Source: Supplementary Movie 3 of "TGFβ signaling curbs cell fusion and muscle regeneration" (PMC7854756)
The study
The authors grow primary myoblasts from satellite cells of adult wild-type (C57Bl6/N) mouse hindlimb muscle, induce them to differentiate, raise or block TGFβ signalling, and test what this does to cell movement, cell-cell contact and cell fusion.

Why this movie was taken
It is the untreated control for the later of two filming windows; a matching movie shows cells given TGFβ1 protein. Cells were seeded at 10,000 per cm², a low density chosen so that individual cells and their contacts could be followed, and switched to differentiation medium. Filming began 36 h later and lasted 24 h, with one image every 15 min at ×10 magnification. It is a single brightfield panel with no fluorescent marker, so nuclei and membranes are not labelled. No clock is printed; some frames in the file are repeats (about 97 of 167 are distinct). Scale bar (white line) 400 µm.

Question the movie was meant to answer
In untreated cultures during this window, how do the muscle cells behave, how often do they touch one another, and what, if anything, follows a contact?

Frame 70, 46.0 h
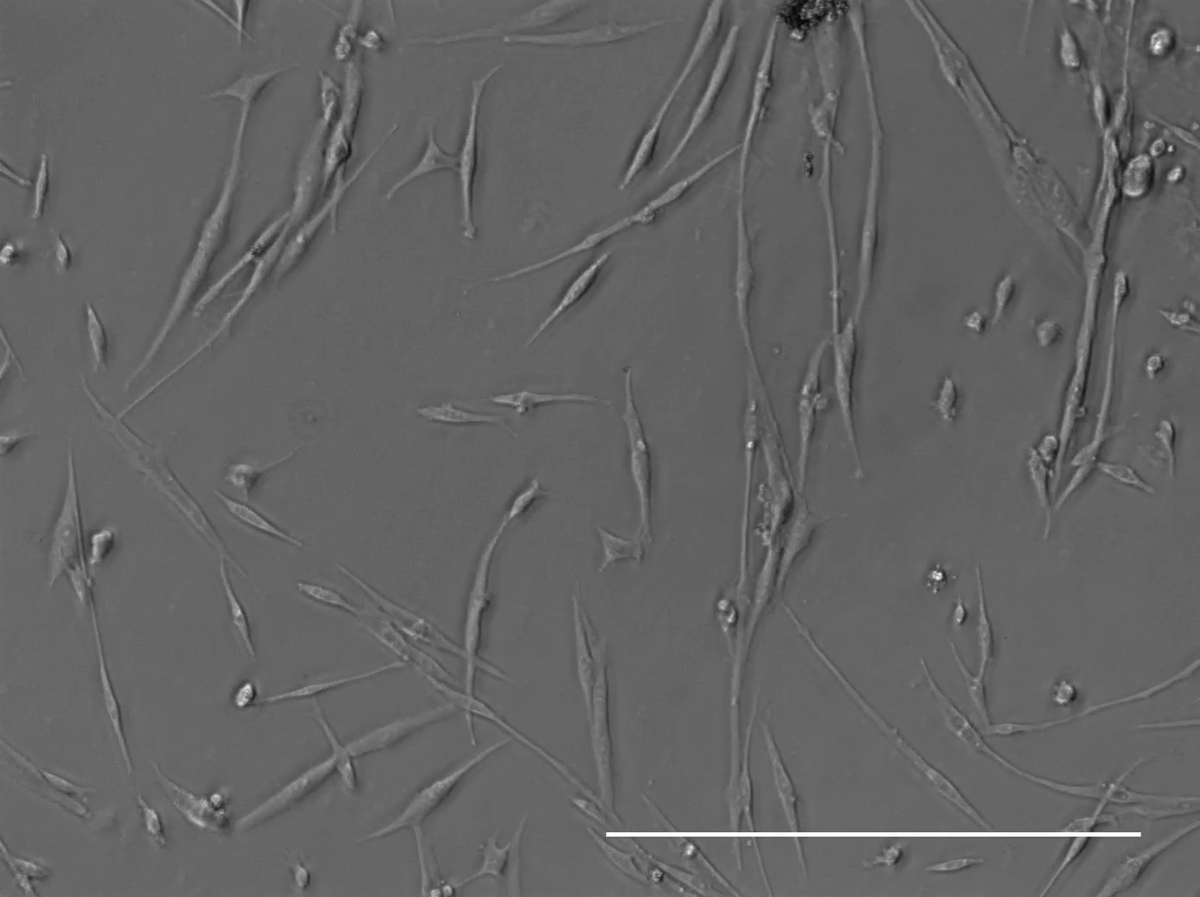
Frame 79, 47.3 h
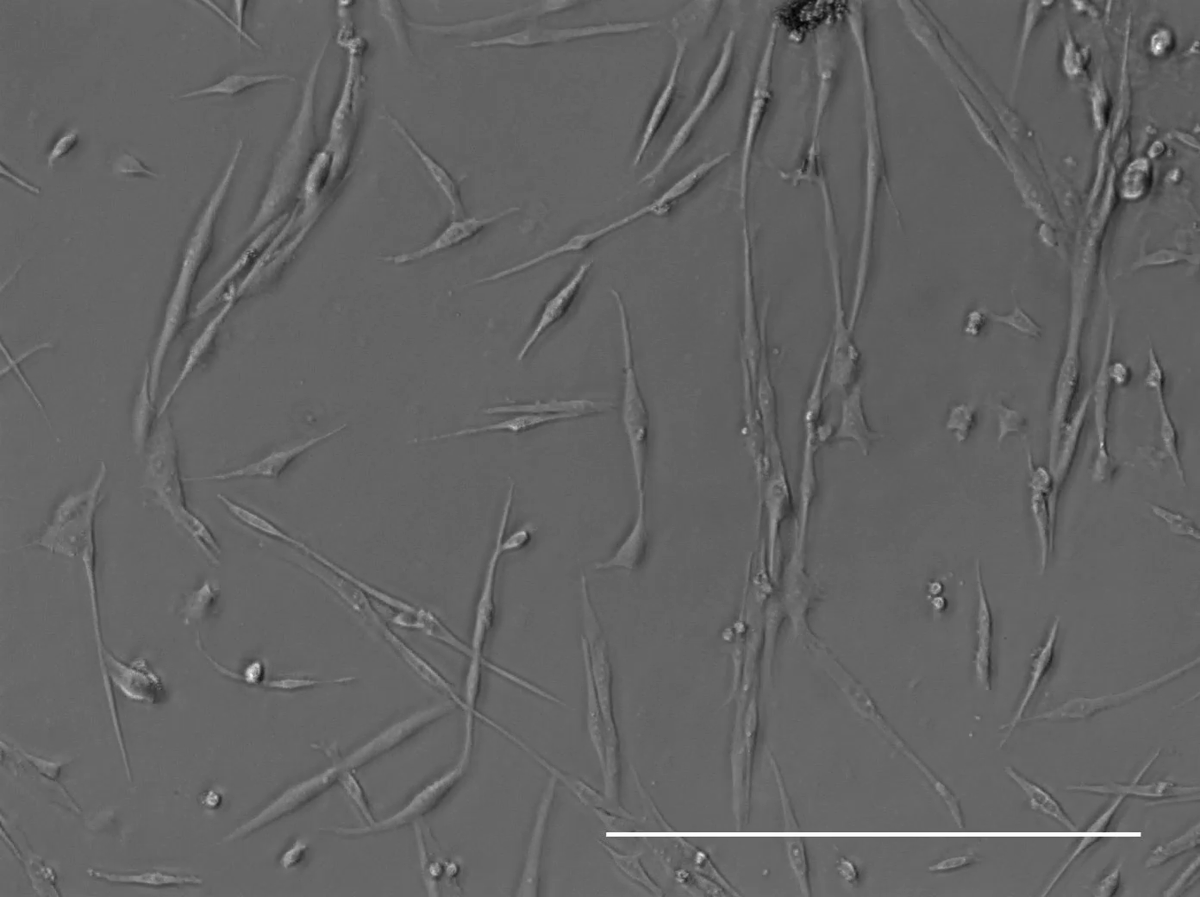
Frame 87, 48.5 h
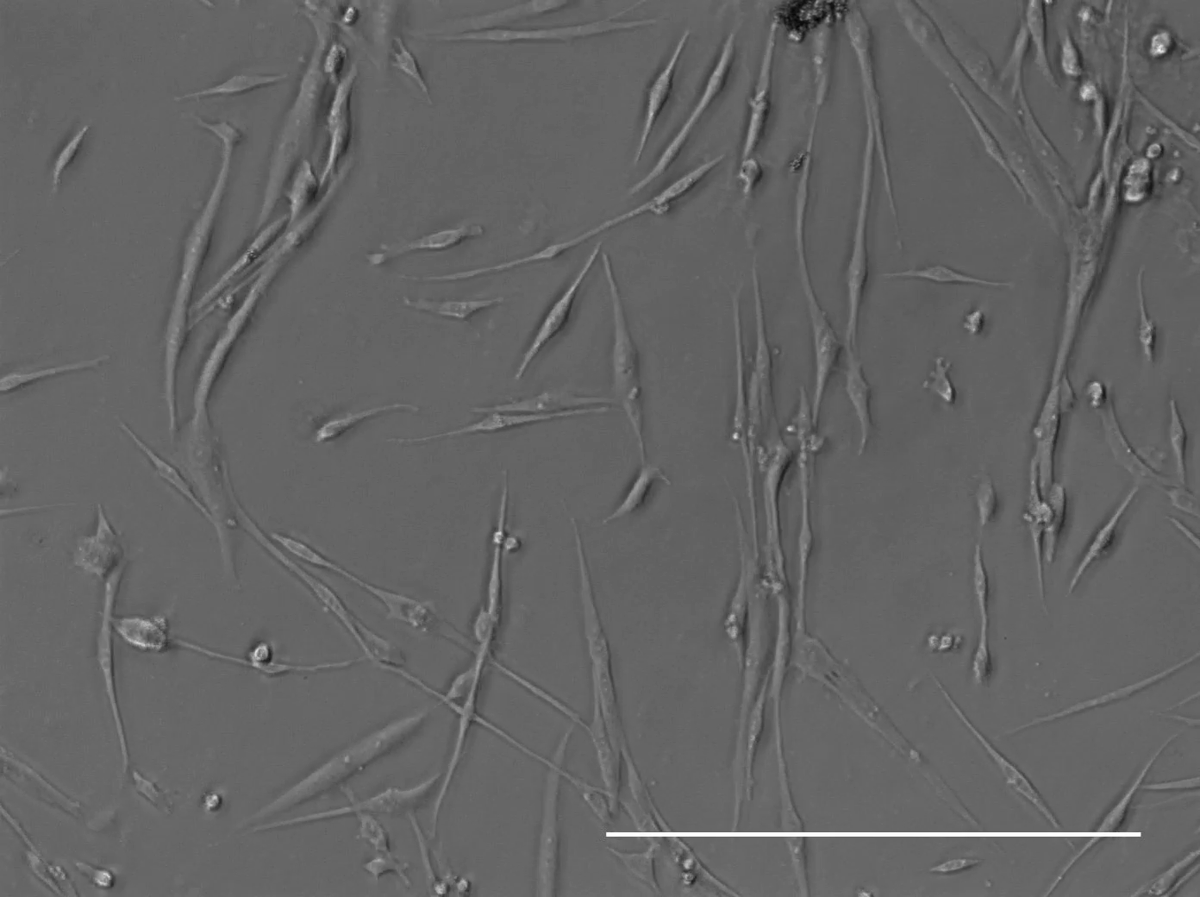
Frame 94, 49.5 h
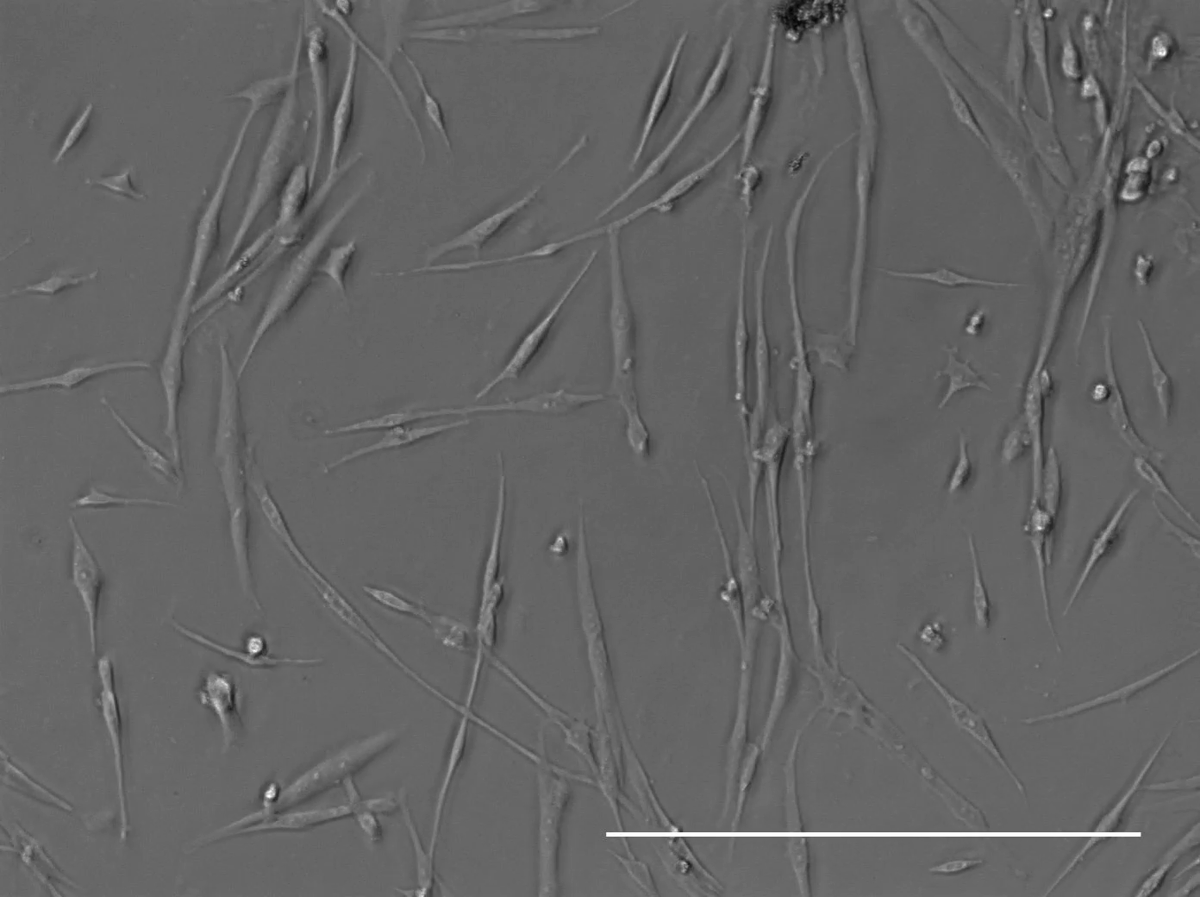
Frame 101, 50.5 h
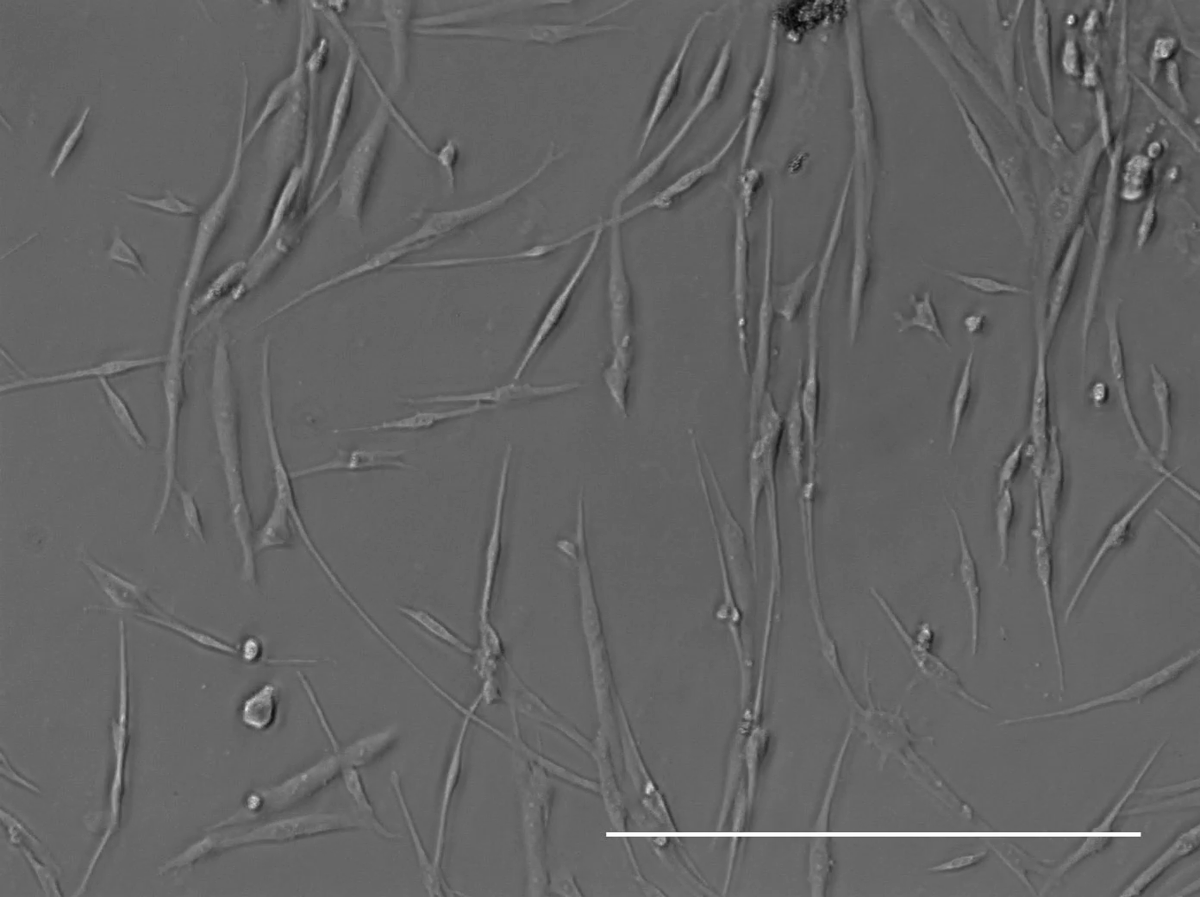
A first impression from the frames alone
A temporary tip contact leaves a lasting change in the contacted cell's orientation. Seen: at 45.6–46.0 h a spindle puts its tip on the flat cell, which lies roughly 40° off the spindle group's axis. Through 46.9–48.2 h the flat cell shortens, broadens and swings towards that axis. When the junction parts by 49.5 h it is nearly vertical, and it stays so to about 53 h with the tips separate. The notes treat such contacts as reversible and without outcome. Inference: traction through a short-lived adhesion may rotate a neighbour, and the neighbour keeps the new polarity, so contacts that never fuse could build the later parallel strands. Alternatives are independent turning or guidance by other neighbours.

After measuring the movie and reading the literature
A muscle cell turns while touching its neighbours
One flat muscle cell swung from a diagonal to a nearly upright position while several neighbours touched it, and stayed roughly upright for about five hours, but three other cells touched in a similar way did not turn, so the movie does not show that such touches steer cells.

What fails first: the claim needs contacted cells to turn more than matched uncontacted ones and to keep the axis by themselves. The automatic contact test proved unreliable, a matched comparison could not be made, and the small by-eye check went against the claim. Of four tip-to-side contacts examined, one touched cell turned. The three that did not: a diagonal cell, probably the same flat cell earlier, touched for about 2.5 h (f37-54) while its angle moved by less than about 10 degrees; an upright cell touched intermittently over f72-99 and staying near 5 degrees from vertical; and a horizontal cell touched by two spindles over f101-118 and staying horizontal.

The single turn itself is real. The flat cell lay about 40 degrees from vertical just before contact, 7 degrees at 48.2 h, and within about 9 degrees from separation until 55 h, after which its upper half bent away. Drift is a few pixels and repeated frames were identified.

But it was not one brief contact. The tip was there for about four hours, and several other cells touched the flat cell. At 45.6-46.3 h a straight process met it almost at right angles, and the angle stayed at 38-42 degrees. The swing began once the old upper end was lost and the cell had shortened and broadened. A new process then grew up beside and past the spindle tip. The cell ended about 40 degrees short of the spindle's axis and parallel to another neighbour.

Cells can turn without contact. Among isolated elongated cells, 1 of 28 tracks turned 30 degrees or more in 1.5 h, but 3 of 16 did so in 2 h, including one that shortened to a teardrop and re-extended in a new direction. So the timing with contact is suggestive only.

The best reading, inferred from one cell and a second that slid upright along its edge, is ordinary re-spreading along neighbours. A pull is not excluded: the attached end moved about 41 um with the spindle tip, but force was not measured and who dragged whom cannot be seen. Memory is untested, because neighbours stayed close and touched the cell again.

The paper counts contacts and fusions but, in the passages and figures examined (Figs 4 and 9), does not measure cell turning. Mutual alignment of primary myoblasts is known at population level (PMC13594122). What is left is one described turn, with no new principle shown.

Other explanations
1. Traction rotates the cell, which keeps the axis (first reader): about 12%. For: the turn falls inside the contact; the attached end moves with the tip while the lower end stays nearly fixed. Against: a straight, taut-looking process met the cell nearly at right angles and off-centre at 45.6-46.3 h with the angle at 38-42 deg; by f87-89 the spindle is curved; axes end about 40 deg apart; 0 of 3 other tip-to-side contacts gave a turn. Force and direction of pull are untested.
2. Independent turning by retraction and re-spreading: about 25%. For: isolated track 32 shortened to a teardrop and turned 56 deg in 2.3 h; track 917 turned about 80 deg after rounding; 3 of 16 isolated tracks turned >=30 deg in 2 h (the third, track 1408, carries a bright body and only just qualifies). Against: 1 of 28 in 1.5 h; here timed to several contacts.
3. Drift, repeated frames or identity swap: <3% for f62-103.
Memory versus continuing neighbours: not separable. The cell lies about 50 px from a parallel cell, its upper end is near the group, and other cells touch it at f103-121.

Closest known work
Nearest paper opened: PMC13594122 (passages by keyword): primary myoblasts as an evolving active nematic; cells align to one another and order rises as myotubes form. Same: neighbouring myoblasts co-align. Differs: dense cultures and population fields. Left as new: only one described single-cell turn, no new principle.
Abstracts only: PMC10224984, muscle orientation set by tissue forces in vivo; PMC4552721 and PMC5988567, N-cadherin contacts repolarise forces in neural crest, a repulsive outcome in another cell type; PMC11234378, spindle-shaped cells align under confinement in fly embryos. Two papers recalled from memory were searched for and not found; not used as evidence.

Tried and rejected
1. Merge-and-split contact test: Movie 3, 1 more aligned vs 4 less of 9; Movie 4, 3 vs 0 of 4; Movie 1, 0 vs 1 of 1; Movie 2, 0 vs 0 of 1. On inspection several are near-passes, identity swaps or edge cells, so it is not used for or against.
2. Base rate in isolated cells: strict filter, relaxed, then without the rejected tracks 195, 811, 823. At 1.0 h 1 of 49 tracks, 1.5 h 1 of 28, 2.0 h 3 of 16 turn >=30 deg. Tracks 937 and 1047 of Movie 4 are also edge or merge errors. Too few long tracks in Movies 1 and 2.
3. Correction of my first draft: the tip at x 600, y 430 does not rest on the vertical cell throughout f81-99; there are gaps at f77 and f85, with clear contact at f89, f92 and f99. It is an intermittent contact.
4. The three counterexamples were chosen by eye, not sampled at random; two of the targets already lay near an axis of their neighbours.
5. First segmentation run returned nothing and was redone.
Not possible from this movie: force, adhesion, myosin or cadherin tests.

